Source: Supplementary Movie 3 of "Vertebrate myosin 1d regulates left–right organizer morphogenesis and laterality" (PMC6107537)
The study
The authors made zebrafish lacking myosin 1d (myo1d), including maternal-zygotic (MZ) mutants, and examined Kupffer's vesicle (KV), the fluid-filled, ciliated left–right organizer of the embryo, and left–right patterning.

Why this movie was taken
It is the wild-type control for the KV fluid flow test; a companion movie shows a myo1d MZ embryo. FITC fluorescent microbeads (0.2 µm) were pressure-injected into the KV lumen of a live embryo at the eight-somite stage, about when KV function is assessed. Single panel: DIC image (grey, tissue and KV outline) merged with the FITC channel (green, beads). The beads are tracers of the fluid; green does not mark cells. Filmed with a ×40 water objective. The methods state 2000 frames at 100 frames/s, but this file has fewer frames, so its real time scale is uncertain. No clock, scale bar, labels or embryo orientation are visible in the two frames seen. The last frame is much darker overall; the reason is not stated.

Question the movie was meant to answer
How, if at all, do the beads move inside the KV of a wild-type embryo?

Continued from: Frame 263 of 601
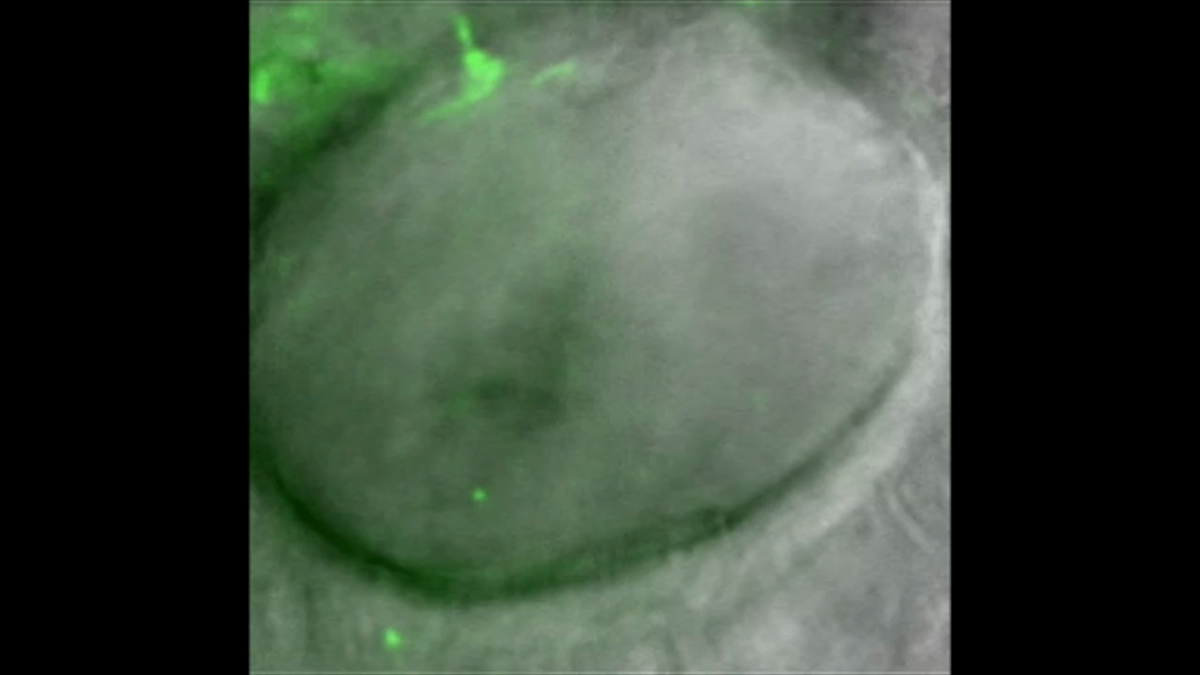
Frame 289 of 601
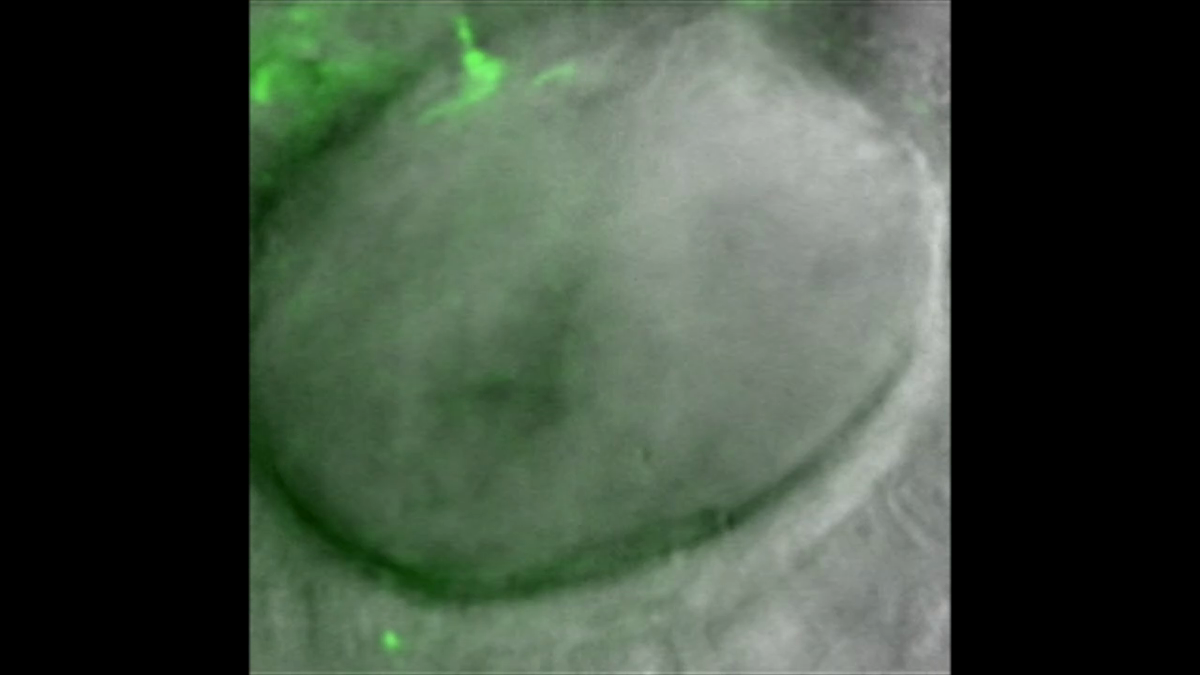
Cilia-driven flow in Kupffer's vesicle carries two tracers clockwise as filmed early in this interval. The bead near the lower wall advances about 3% of the vesicle's width while blurring, then disappears, so its earlier inward loop did not become a trapped orbit. The far-side bead travels obliquely toward the lower wall, about 10% of the width in ten frames, sharp at first and then fading out. For an 80 µm vesicle, that is roughly 80 µm/s at 100 frames per second, or 25 µm/s if the file spans 20 s. Simultaneous clockwise motion in two regions favours a shared circulation over one local eddy.

After that, at the opposite end of the lumen, a faint bead climbs along the wall by about 4–5% in the last six frames, the direction expected for the same clockwise circulation. A small dark speck in the lumen shifts slightly without clear circling. It could be an unlabelled particle or a ciliary structure, so I draw no flow from it. The wall and stuck aggregates hold still, and no circuit is completed.

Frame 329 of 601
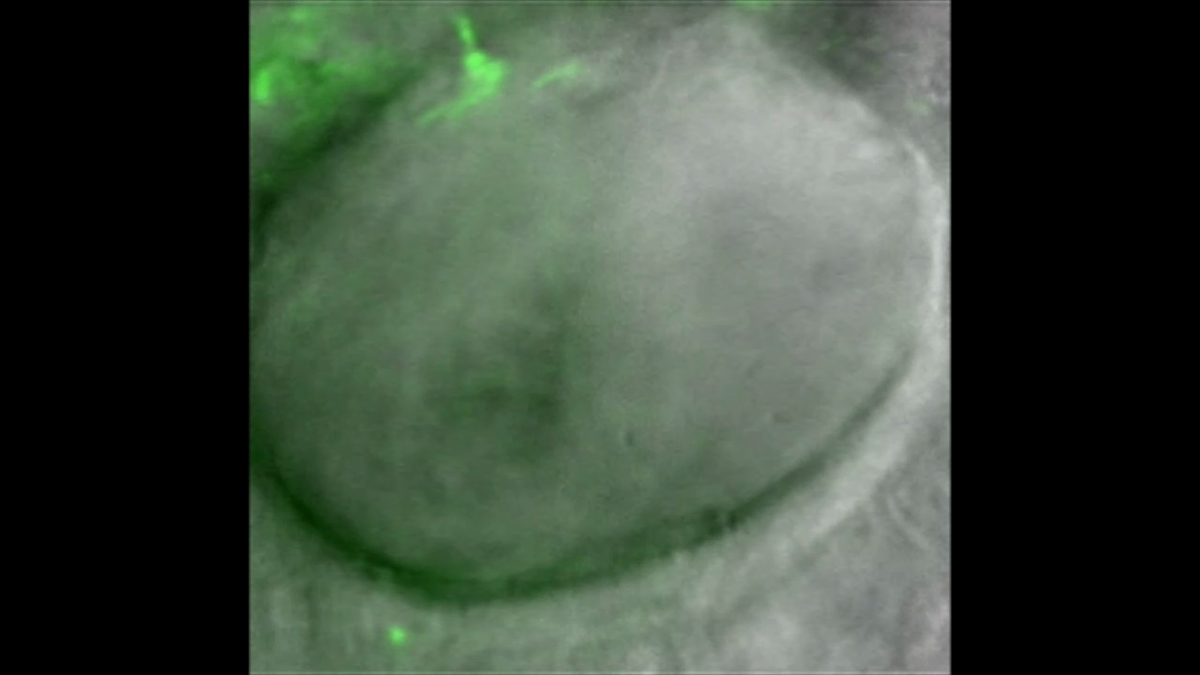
Cilia-driven circulation continues in Kupffer's vesicle, and a bead now shows it in the inner fluid. Below the middle, along the edge of the dark central patch, a bead travels about 8% of the vesicle's width in eight frames, clockwise as filmed: roughly 80 µm/s (80 µm vesicle, 100 frames per second), or 24 µm/s if the file spans 20 s. A bead just inside the lower wall and a speck about 9% farther along eight frames later would fit the same flow, but an earlier speck near that second position means they may be different beads. Toward the upper far side, a faint tracer moves clockwise by about 4% in ten frames before fading.

Not everything follows this sense. Near the far wall, small unlabelled particles stream inward, one by about 14% in twelve frames, partly against the clockwise direction; they may lie at another depth of a three-dimensional flow. The dark particle seen earlier first shifts the clockwise way, then lingers and partly returns, so local stirring or a tether could explain it. The isolated bead outside the vesicle shifts by about 1% at the end while the wall and main clump hold still, suggesting local movement rather than embryo drift.

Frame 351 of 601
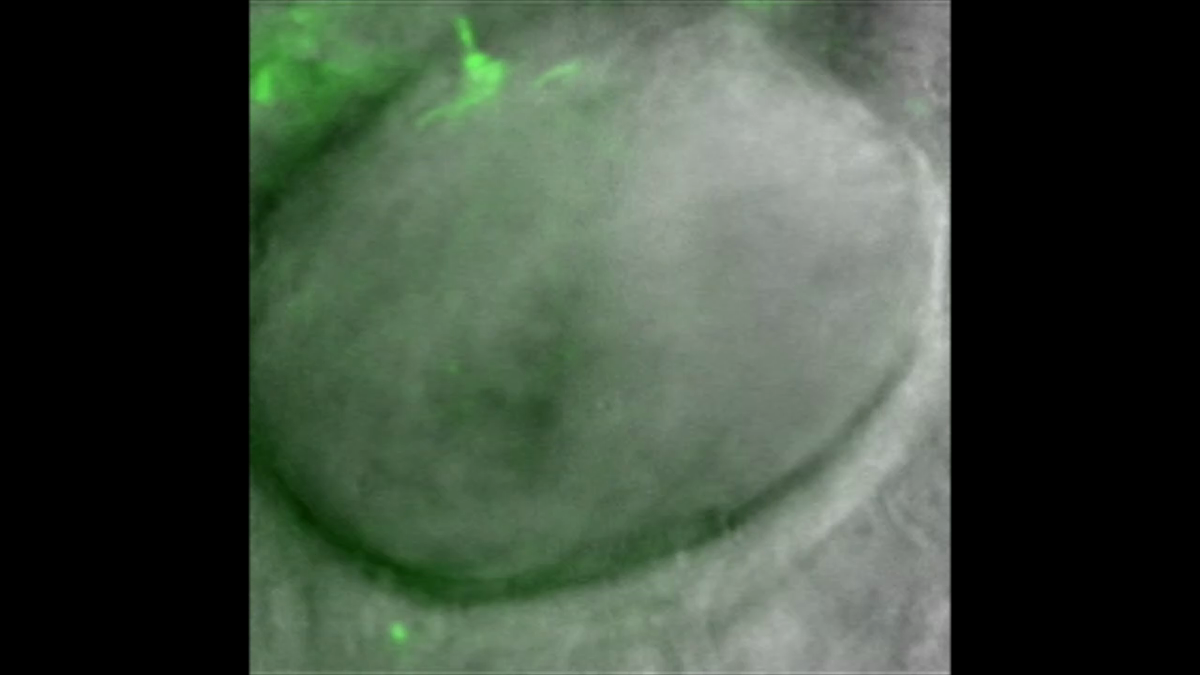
Fluid in Kupffer's vesicle now appears to carry the small unlabelled particle, which lingered before, inward and clockwise as filmed. It barely moves at first, then travels away from the lower wall toward the dark central patch, covering about 6% of the vesicle's width. It changes from a dark mark to a paler, ring-like spot, a contrast change that fits movement through focus and so some travel in depth. This weakens my earlier suggestion of a tether, although a long or loose attachment remains possible.

For an 80 µm vesicle, its average speed is roughly 20 µm/s at 100 frames per second, or 6 µm/s if the file spans 20 s. That is slower than the fluorescent beads near the wall, and it exceeds likely diffusion.

On the other side of the dark patch, a faint fluorescent bead moves outward, with a weaker clockwise component, by about 6% in 16 frames: roughly 30 or 10 µm/s. It runs in much the same direction as the first bead seen in this half of the vesicle, so outward flow here recurs. The wall and main aggregates hold still, and no circuit is completed.

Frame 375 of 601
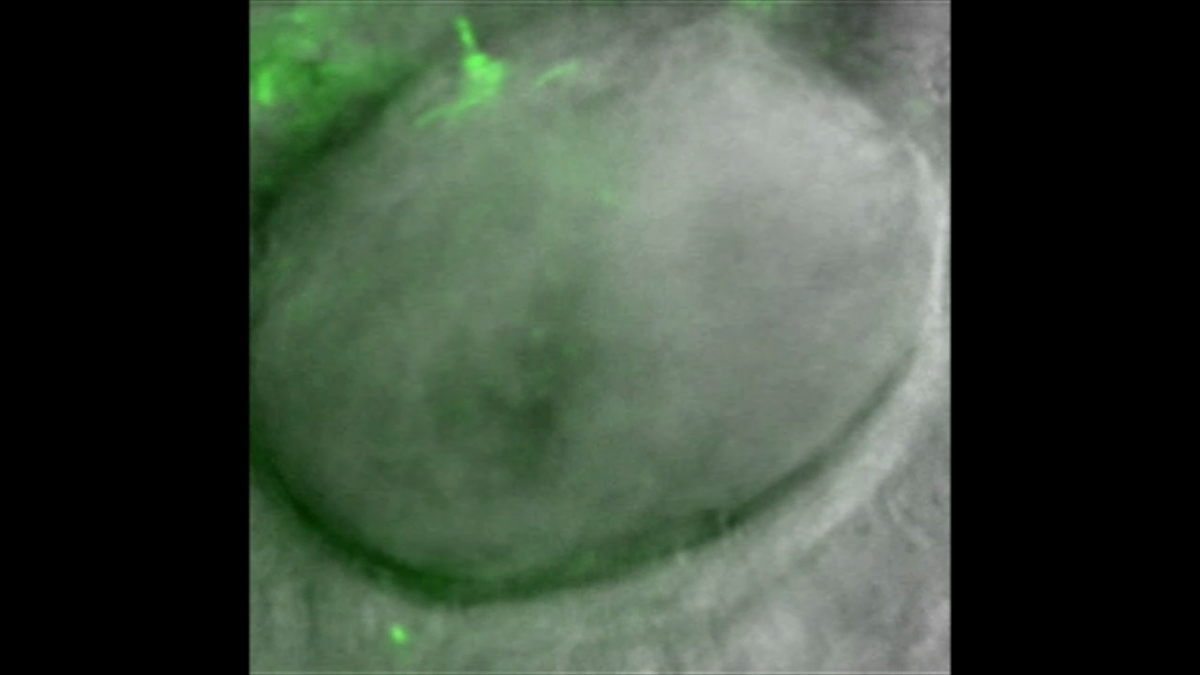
Fluid in Kupffer's vesicle carries tracers inward from two parts of the wall, so the flow has a component toward the middle as well as around the edge. A faint, elongated tracer near the upper wall starts as a weak haze, then creeps steadily toward the dark central patch without clearly turning back, and sharpens late, probably as it nears focus. It covers about 5–7% of the vesicle's width. For an 80 µm vesicle, that is roughly 20 µm/s at 100 frames per second, or 6 µm/s if the file spans 20 s, slower than most wall-side beads. Its nearly radial path does not add to the evidence for clockwise circling; a three-dimensional return flow or a local eddy could produce it.

In the upper far region, a small unlabelled particle streams inward much faster, about 11% of the width in eight frames. Like the ones seen there earlier, it runs partly against the clockwise sense, which again suggests that the flow differs with depth or that the axis of rotation is off-centre.

A speck beside the dark patch barely moves, so it may be stuck to the vesicle's roof or floor, or lie in slow fluid near the centre of rotation. Another appears near it too late to track. The wall holds still, and no circuit is completed.

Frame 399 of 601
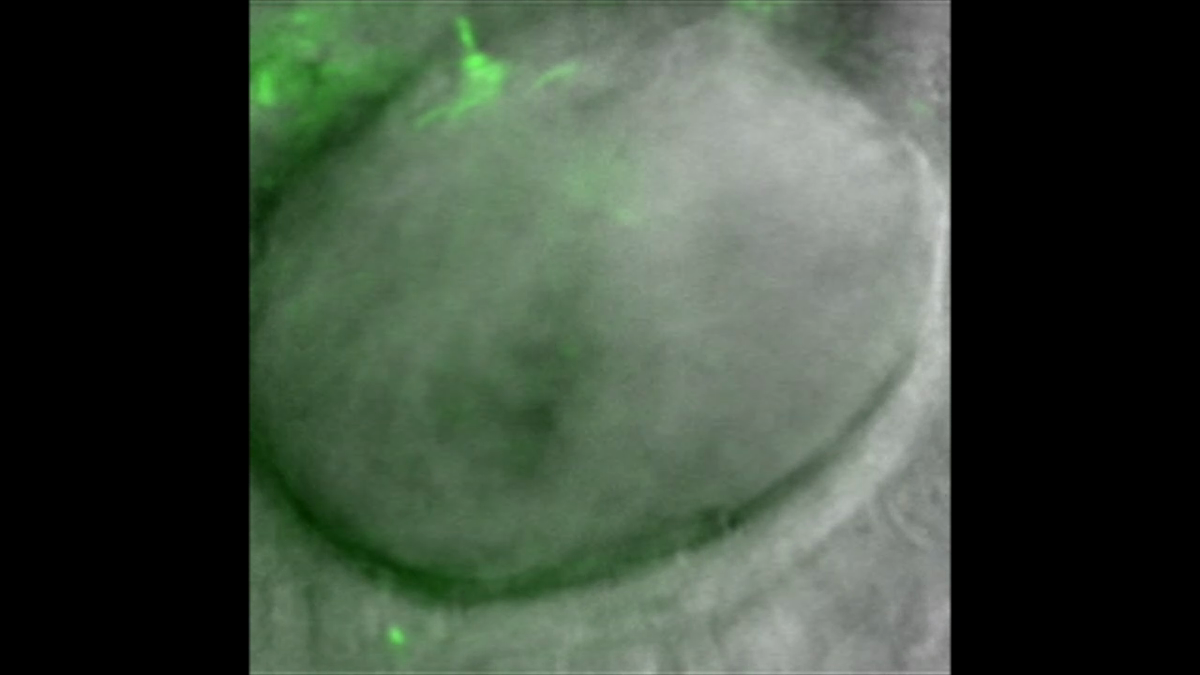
Fluid in Kupffer's vesicle carries the same faint tracer further from the upper wall, but unevenly. It moves obliquely inward and clockwise as filmed over about the first eight frames, nearly stalls for roughly the next twelve, then edges inward again. My earlier "nearly radial" reading therefore needs softening, because the path now has a circulating component too.

The tracer's net advance is about 4% of the vesicle's width. For an 80 µm vesicle that averages about 13 µm/s at 100 frames per second, or 4 µm/s if the file spans 20 s, slower than most wall-side beads. Diffusion could supply much of this step, but its rough continuity with the previous inward drift favours weak flow. The pause could reflect slower fluid away from the cilia, opposing jostling, or travel in depth, which would also explain its changing blur.

A second unlabelled particle in the upper far region meanwhile drifts inward by about 8% in ten frames, along the same line as the one before it, so this inward stream persists. One speck beside the dark patch fades; its neighbour barely moves, still fitting a stuck bead or slow central fluid. No circuit is completed.

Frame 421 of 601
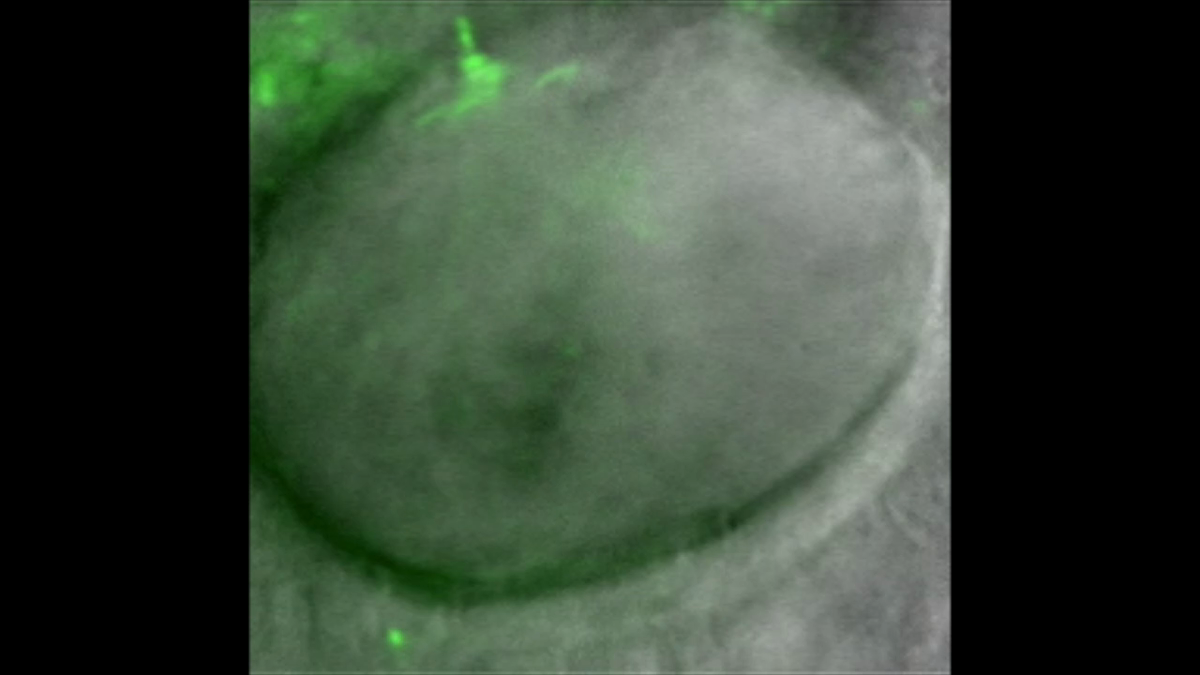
Fluid in the inner part of Kupffer's vesicle carries tracers slowly and unevenly, but the net drift still fits clockwise circulation as filmed. A bead enters focus between the dark central patch and the far wall. It shifts inward and toward the lower wall, nearly stalls, then steps outward and onward before vanishing. If this is a single bead (it is barely detectable early on), it covers about 4% of the vesicle's width in 14 frames. For an 80 µm vesicle, that is roughly 23 µm/s at 100 frames per second, or 7 µm/s if the file spans 20 s. That is more than typical diffusion, though jostling probably adds to its wandering.

The faint tracer from the upper wall hesitates again, then moves obliquely inward and clockwise late on, for a net 3%, so its earlier stall was not permanent trapping. Both slow paths suggest that ciliary driving weakens away from the wall. The speck beside the dark patch barely shifts, still fitting a stuck bead or slow central fluid. No circuit is completed.

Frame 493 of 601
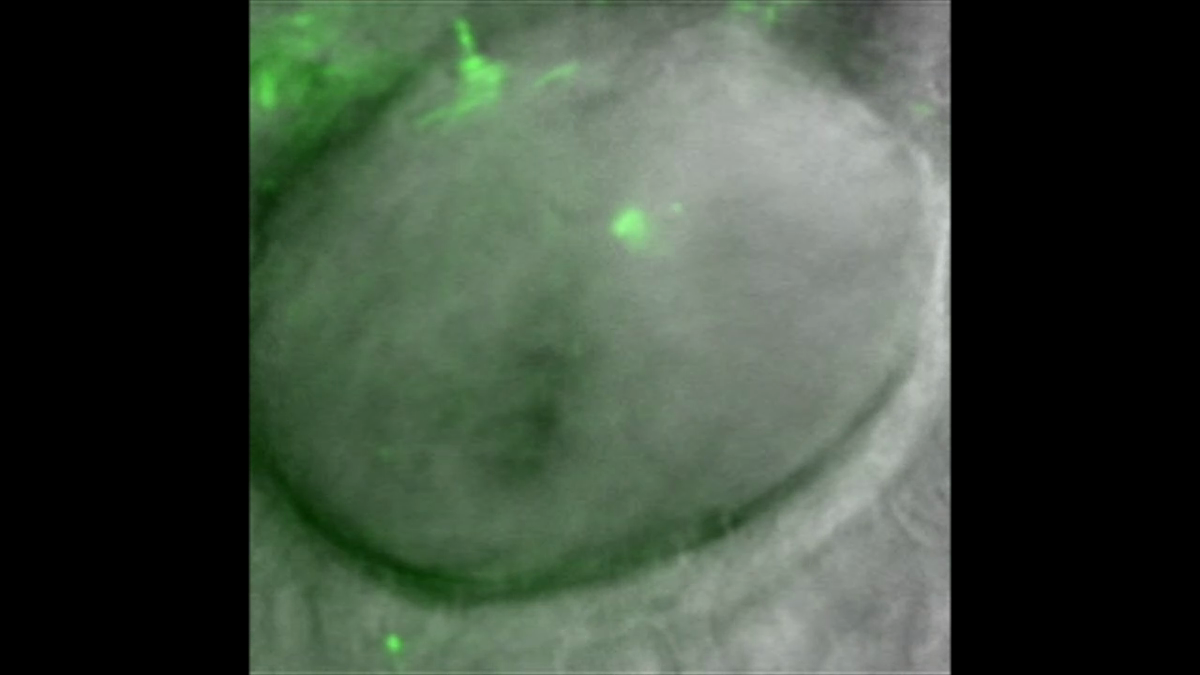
Fluid in Kupffer's vesicle carries the faint tracer from the upper wall further inward and into focus, showing that it is a bead cluster. Its broad haze condenses into a bright body that looks two-lobed midway, then more compact with a dim tail, so the cluster is probably turning as it moves in depth. Some of its earlier uneven "steps" may therefore have been changes in blur or shape.

The cluster moves inward by about 4–5% of the vesicle's width, mostly before frame 469, then nearly stalls with little clockwise progress. For an 80 µm vesicle, that averages roughly 5 µm/s at 100 frames per second, or 1.6 µm/s if the file spans 20 s, fitting weak inner flow, with some jostling.

An unlabelled particle drifts slowly past just below the vesicle's middle, clockwise as filmed, covering about 9% of the width over the whole interval. At roughly 11 or 3 µm/s, it shows that slow inner fluid can share the clockwise sense. A faint speck near the lower wall at frame 469, and another farther along at 493, would also fit clockwise circulation if they are one bead, but no continuous track joins them. No circuit is completed.

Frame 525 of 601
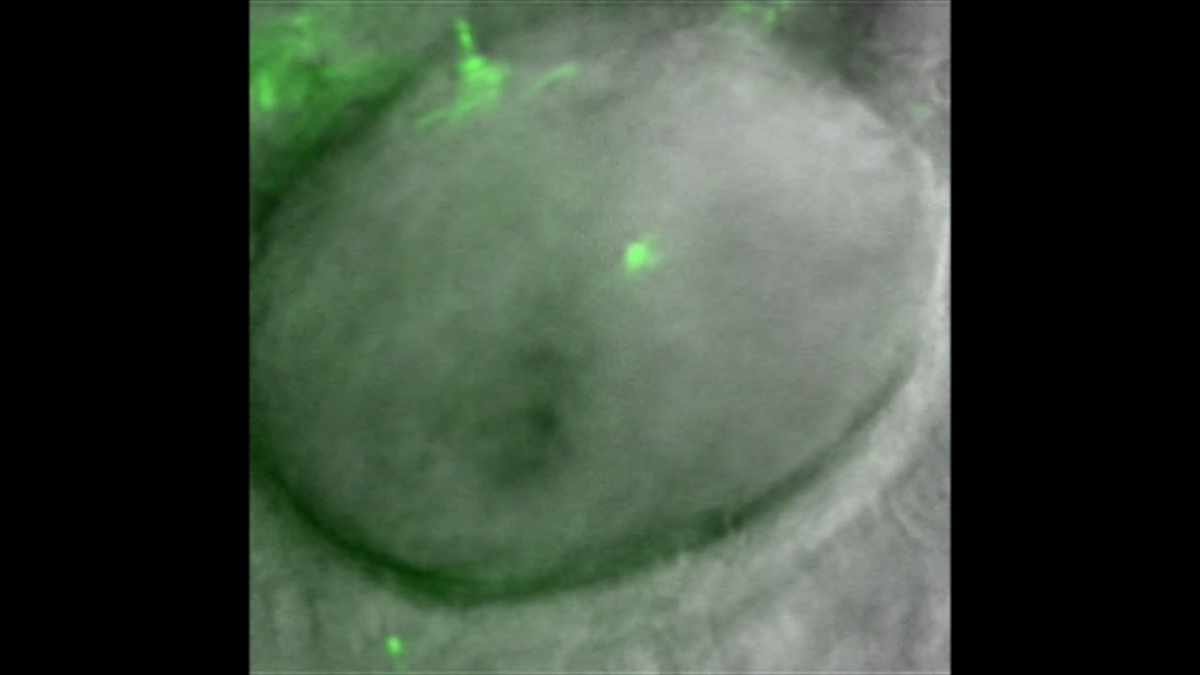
Fluid in the inner part of Kupffer's vesicle moves the bead cluster again, so its stall before frame 493 was a pause, not capture, and two smaller beads pass it in the clockwise sense as filmed. The cluster travels mostly inward, with some clockwise progress, advancing about 4–5% of the vesicle's width. Most of this comes in the first half; then it hesitates, steps on and slips back slightly. For an 80 µm vesicle that averages roughly 11 µm/s at 100 frames per second, or 3–4 µm/s if the file spans 20 s, still slower than most wall-side beads.

Sharper focus shows several lobes, and a small knob swings from one side to another, so the cluster is probably tumbling in sheared fluid. A cluster diffuses less than one 0.2 µm bead, so I earlier gave jostling too much credit for its drift.

A speck beside it is a separate bead: it sweeps past on the outer side and away toward the far side, about 8% of the width in 20 frames. Another, nearer the upper wall, moves the same way by about 4–5% in 12 frames. Both outpace the cluster, at roughly 30 or 10 µm/s. No circuit is completed.

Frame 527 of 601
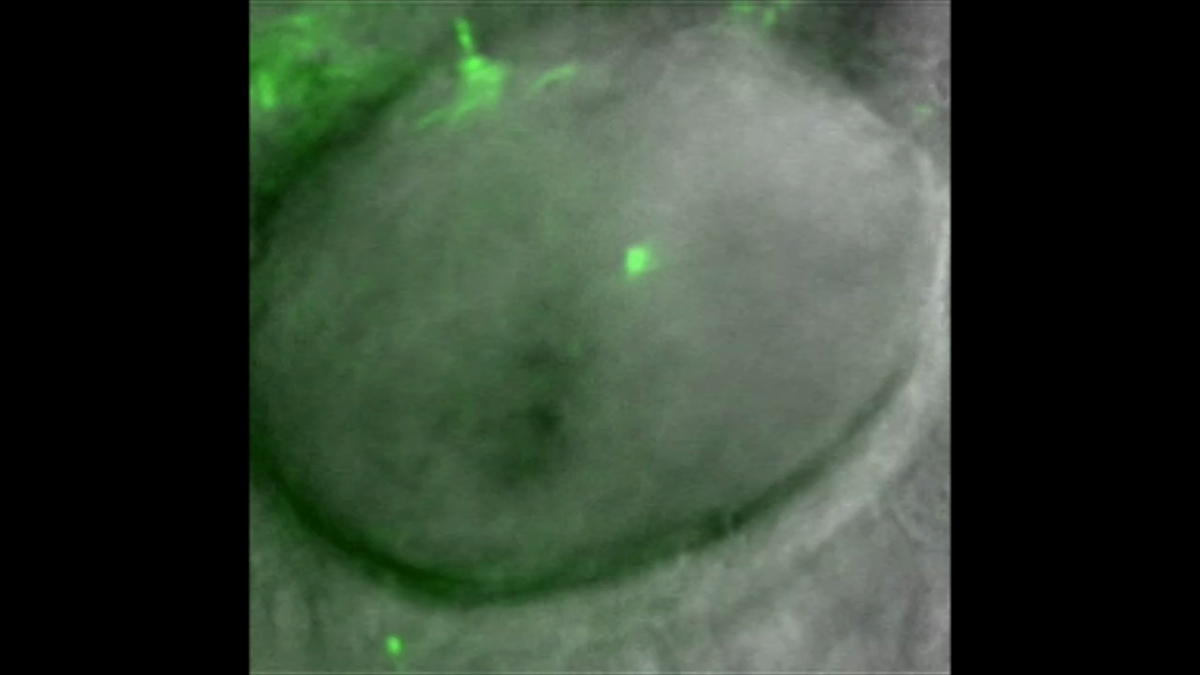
The bead cluster in Kupffer's vesicle edges inward again after its slight slip back, but this tiny step says little about the flow on its own. Its bright body shifts by just under 1% of the vesicle's width, about 0.7 µm for an 80 µm vesicle, while its outline becomes blockier and the small knob on its upper side is no longer distinct. Part of the apparent step may therefore be the cluster turning or changing focus, with the knob moving behind or into the main body. Weak inner flow with some jostling still fits; two frames are too few for a meaningful speed.

The vesicle wall and the stuck aggregates stay put, so the embryo did not drift. Tissue and lumen darken slightly together, mainly on the far side, which points to illumination rather than a response of the lining cells. No other tracer can be followed.

